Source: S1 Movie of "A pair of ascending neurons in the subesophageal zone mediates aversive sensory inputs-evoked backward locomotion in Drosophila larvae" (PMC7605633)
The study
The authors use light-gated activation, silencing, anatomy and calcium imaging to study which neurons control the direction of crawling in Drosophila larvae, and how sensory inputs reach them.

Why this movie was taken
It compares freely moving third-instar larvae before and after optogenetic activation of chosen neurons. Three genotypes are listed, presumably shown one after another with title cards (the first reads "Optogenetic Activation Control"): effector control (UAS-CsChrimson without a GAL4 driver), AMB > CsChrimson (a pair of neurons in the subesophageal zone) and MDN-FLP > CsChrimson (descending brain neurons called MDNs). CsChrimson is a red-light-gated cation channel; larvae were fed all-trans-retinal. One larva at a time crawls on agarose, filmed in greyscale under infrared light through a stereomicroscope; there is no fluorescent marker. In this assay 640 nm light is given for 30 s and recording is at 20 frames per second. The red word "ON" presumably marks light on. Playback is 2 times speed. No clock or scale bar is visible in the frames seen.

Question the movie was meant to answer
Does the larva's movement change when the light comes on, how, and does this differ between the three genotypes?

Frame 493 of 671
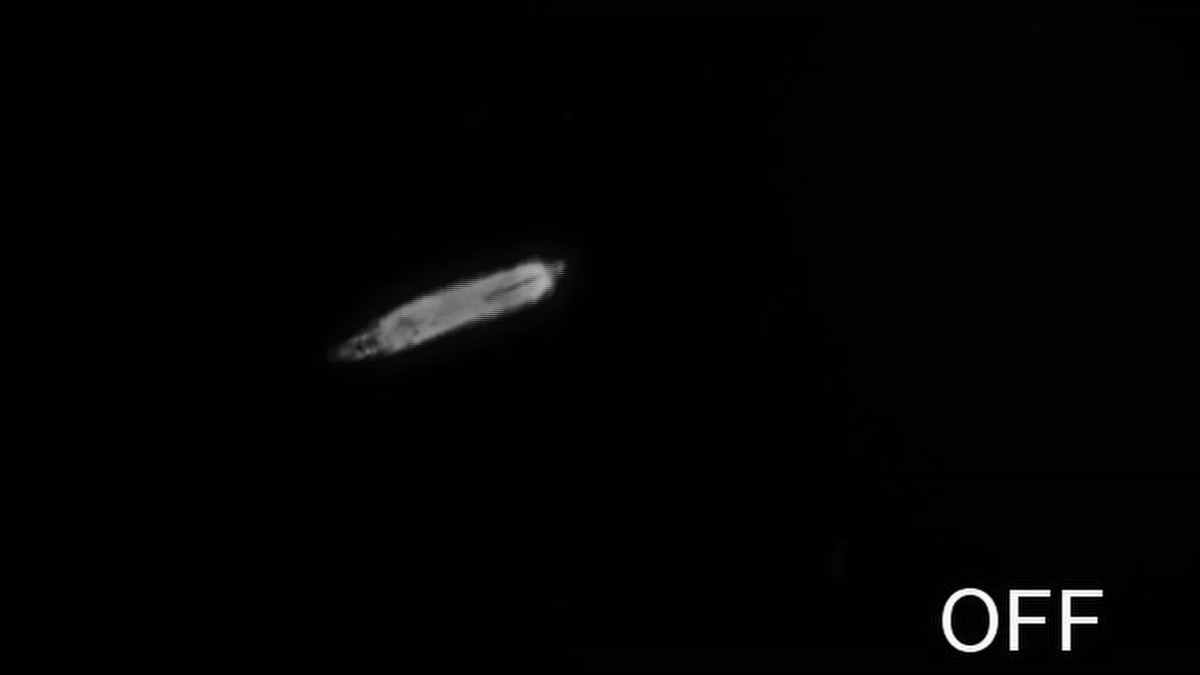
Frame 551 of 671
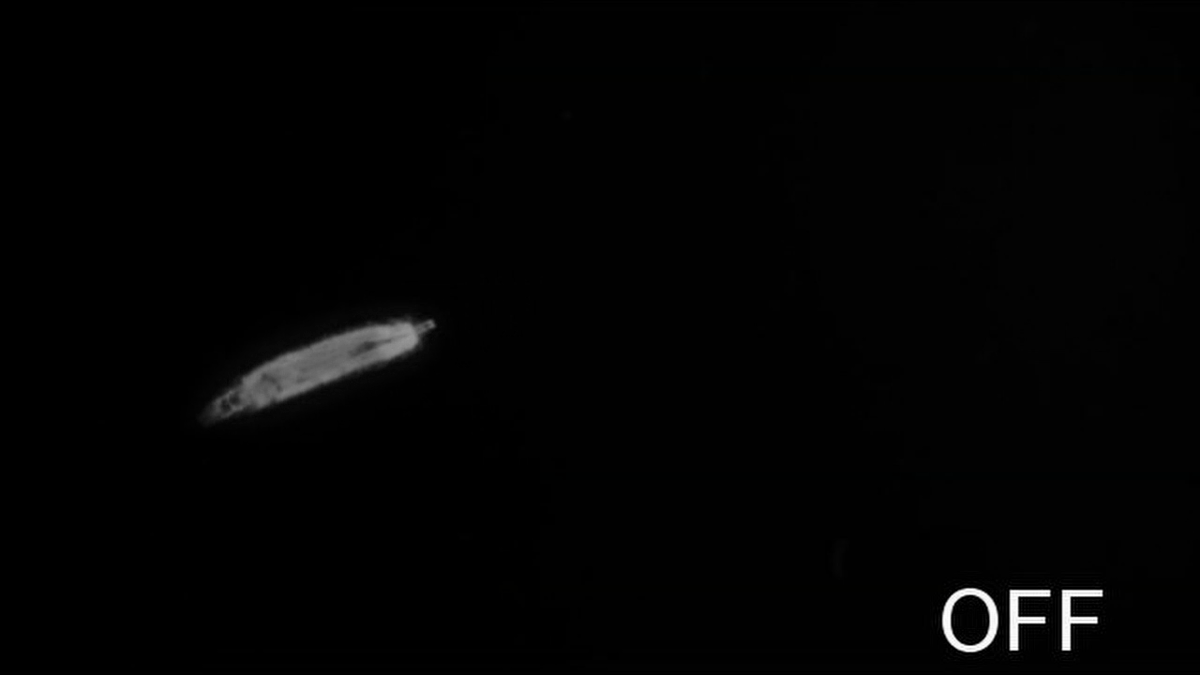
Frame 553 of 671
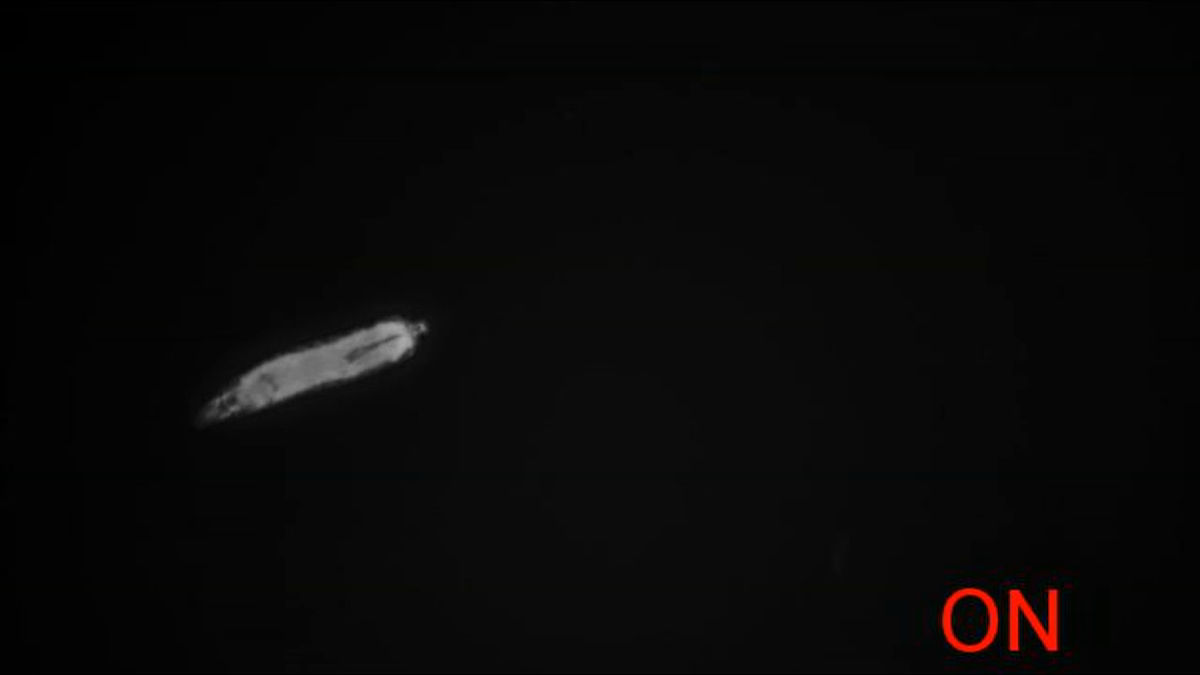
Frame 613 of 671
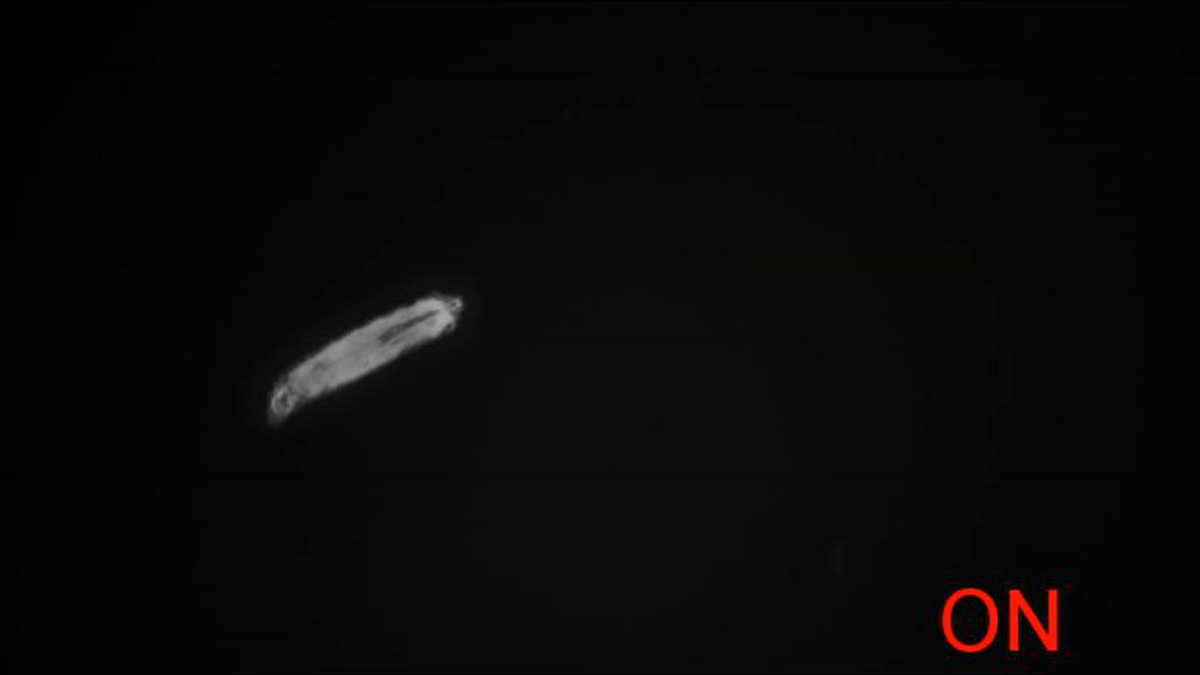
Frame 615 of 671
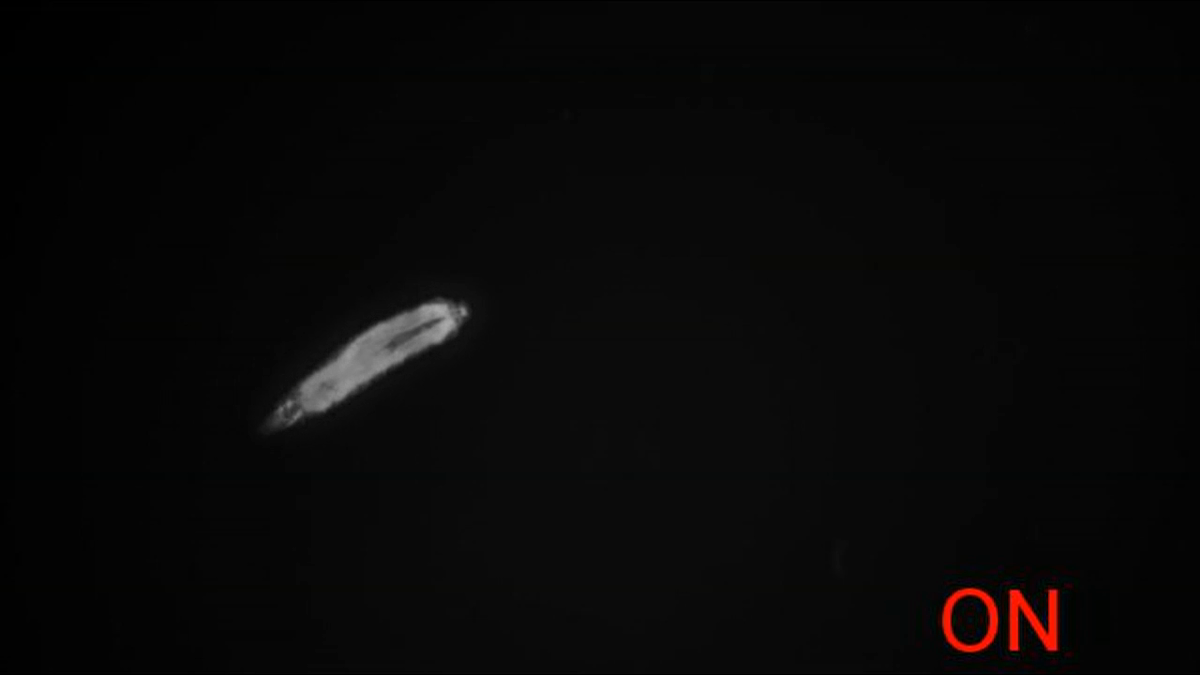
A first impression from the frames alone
MDN drive stops a forward stride part-way, and the tail reverses before the head has withdrawn. Seen: the tail is still moving toward the head at 553. The contraction notch then stalls in the rear half, and the tail retreats by about 561 without a full head extension or a prior head withdrawal. By 575 both ends lie farther back. The AMB larva instead finished its head extension (327-335) before reversing. Known: MDNs recruit Pair1, which inhibits A27h, a premotor neuron of forward waves. Inference: a travelling wave may be vetoed in transit, and the first tail retreat may be either a reflected wave or simple elastic relaxation of the compressed rear. The alternative is that the two lights fell at different stride phases.

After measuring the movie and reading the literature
Backward command cuts a larva's stride short
In the single MDN larva filmed, the head step that should have followed a tail step was missing once the light came on, and the tail backed up before the head had pulled in.

What could not be tested comes first. There is one MDN larva and one light onset, no light at set stride phases, and no nerve-cell recording. Cause and mechanism are therefore inferred.

A crawling fly larva moves by waves. The tail is pulled forward, a contraction runs up the body, and the head steps out. Backing up runs the other way: the head pulls in, the wave runs down, and the tail is pushed out behind. What happens to a forward wave under way when the backward command neurons, MDNs, are switched on?

The light comes on between frames 551 and 553, at the end of a full-sized tail step of 27 px. Before light, 4 of 4 tail steps were followed within 2-4 frames by a head step. After this one, none came. The head stood still until 559, then drifted back. The tail retreated 11 px from 559 to 565 with the head only 5 px back and no head withdrawal first. In 3 of 3 later backward cycles the head went first. The order at onset holds at three brightness-scaled thresholds.

Was the tail retreat elastic recoil? In 4 of 4 frames from 559 to 565 the rear looks most like later backward waves, with a blunt, contracted rear followed by a narrowing one. But margins over forward frames are only 0.006-0.022, and the matching frames share the light-on lighting. Optical flow hints at a mid-body start, with outliers. I call this even odds.

The control (1 of 1), lit soon after its own tail step, extended its head normally. The contrast with the AMB larva fails in part: its head extension after light on was 8-9 px, against about 22 px before, so its stride may have been shortened too. Its head then withdrew before its tail backed up, so it does not repeat the tail-first order.

MDNs are known to excite Pair1, which inhibits the forward neuron A27h and arrests forward crawling. The nearest paper shows that another command neuron, PDM-DN, stops a minority of forward waves in transit, through SEZ-DN1 onto posterior A27h. A cut-off wave is thus a known kind of event.

The source paper counts whole waves only. A reviewer asked whether forward waves are cut off or finished before backward ones begin; the authors deferred it. This movie holds one example favouring cutting off. Left as new is the possibility that the backward wave began in mid-body; I put that at 0.22.

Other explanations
1. Elastic relaxation of a compressed rear, with the forward wave simply switched off. For: slow joint creep of head and tail at 563-575, small shape margins. Against: rear turns blunt, then narrow, as at the end of later backward waves. But similar creep follows 593, so creep does not decide. About 35%.
2. Light-onset pause unrelated to MDN. For: Pair1 larvae without retinal pause briefly at light onset. Against: the S1 control (1 of 1) completes its head step. About 10%.
3. Chance missed stride. Against: 4 of 4 regular OFF strides, then repeated backing up. About 7%.
4. Editing or brightness artefact. Against: scaled thresholds agree; motion is smooth across 551-553. About 5%.
5. Stride phase alone explains MDN versus AMB. Partly accepted: each was lit 0-4 frames after a tail step and both show a reduced or missing head extension. The AMB larva withdrew its head (335-339) before its tail moved back (347-353), so the order of the first retreat differs, in one animal each.
(1 concerns the tail retreat; 2-4 concern the missing head step.)

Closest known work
Nearest: PMC6264072 (opened), Tastekin et al. 2018. PDM-DN activated at set wave phases: about 7% of posterior-segment waves stop at once and about 20% stop at A4; otherwise most finish; SEZ-DN1 targets posterior A27h. Same: a forward wave cut off by a descending command acting on A27h. Differs: it ends in stop and turn, not backward crawling.
PMC6097840 (opened), Carreira-Rosario et al. 2018: MDN "immediately switched" larvae from forward to backward; Pair1 immediately blocks forward crawling and lowers A27h activity. In the passages read, no stride-phase analysis and no tail-first retreat.
PMC8298091 (opened): MDN-Pair1 circuit; no wave-phase analysis in the passages read.
PMC3247229 (opened): silencing motor neurons halts the wave in mid-body and it resumes forward.
PMC4637366 (opened): keyword search only, no match.
PMC7721879, PMC12463391 (titles and abstracts only).
Left as new: a single example of the cut-off ending in backward crawling with a tail-first retreat.

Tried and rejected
Optical flow as proof of a mid-body start: values jump (for example -10.5 at 557), kept only as weak support. Width along a fixed axis showed no clear travelling bulge. Notch position was judged by eye and not used as a measurement. Tip tracking in S2 and S3 Movies failed. Real-time latencies are not given because the file's frame rate was not read. "AMB finished its head extension" rejected. "The tail step stalls" rejected: it was full size. AMB as an example of the same tail-first retreat rejected: its head withdrew first.

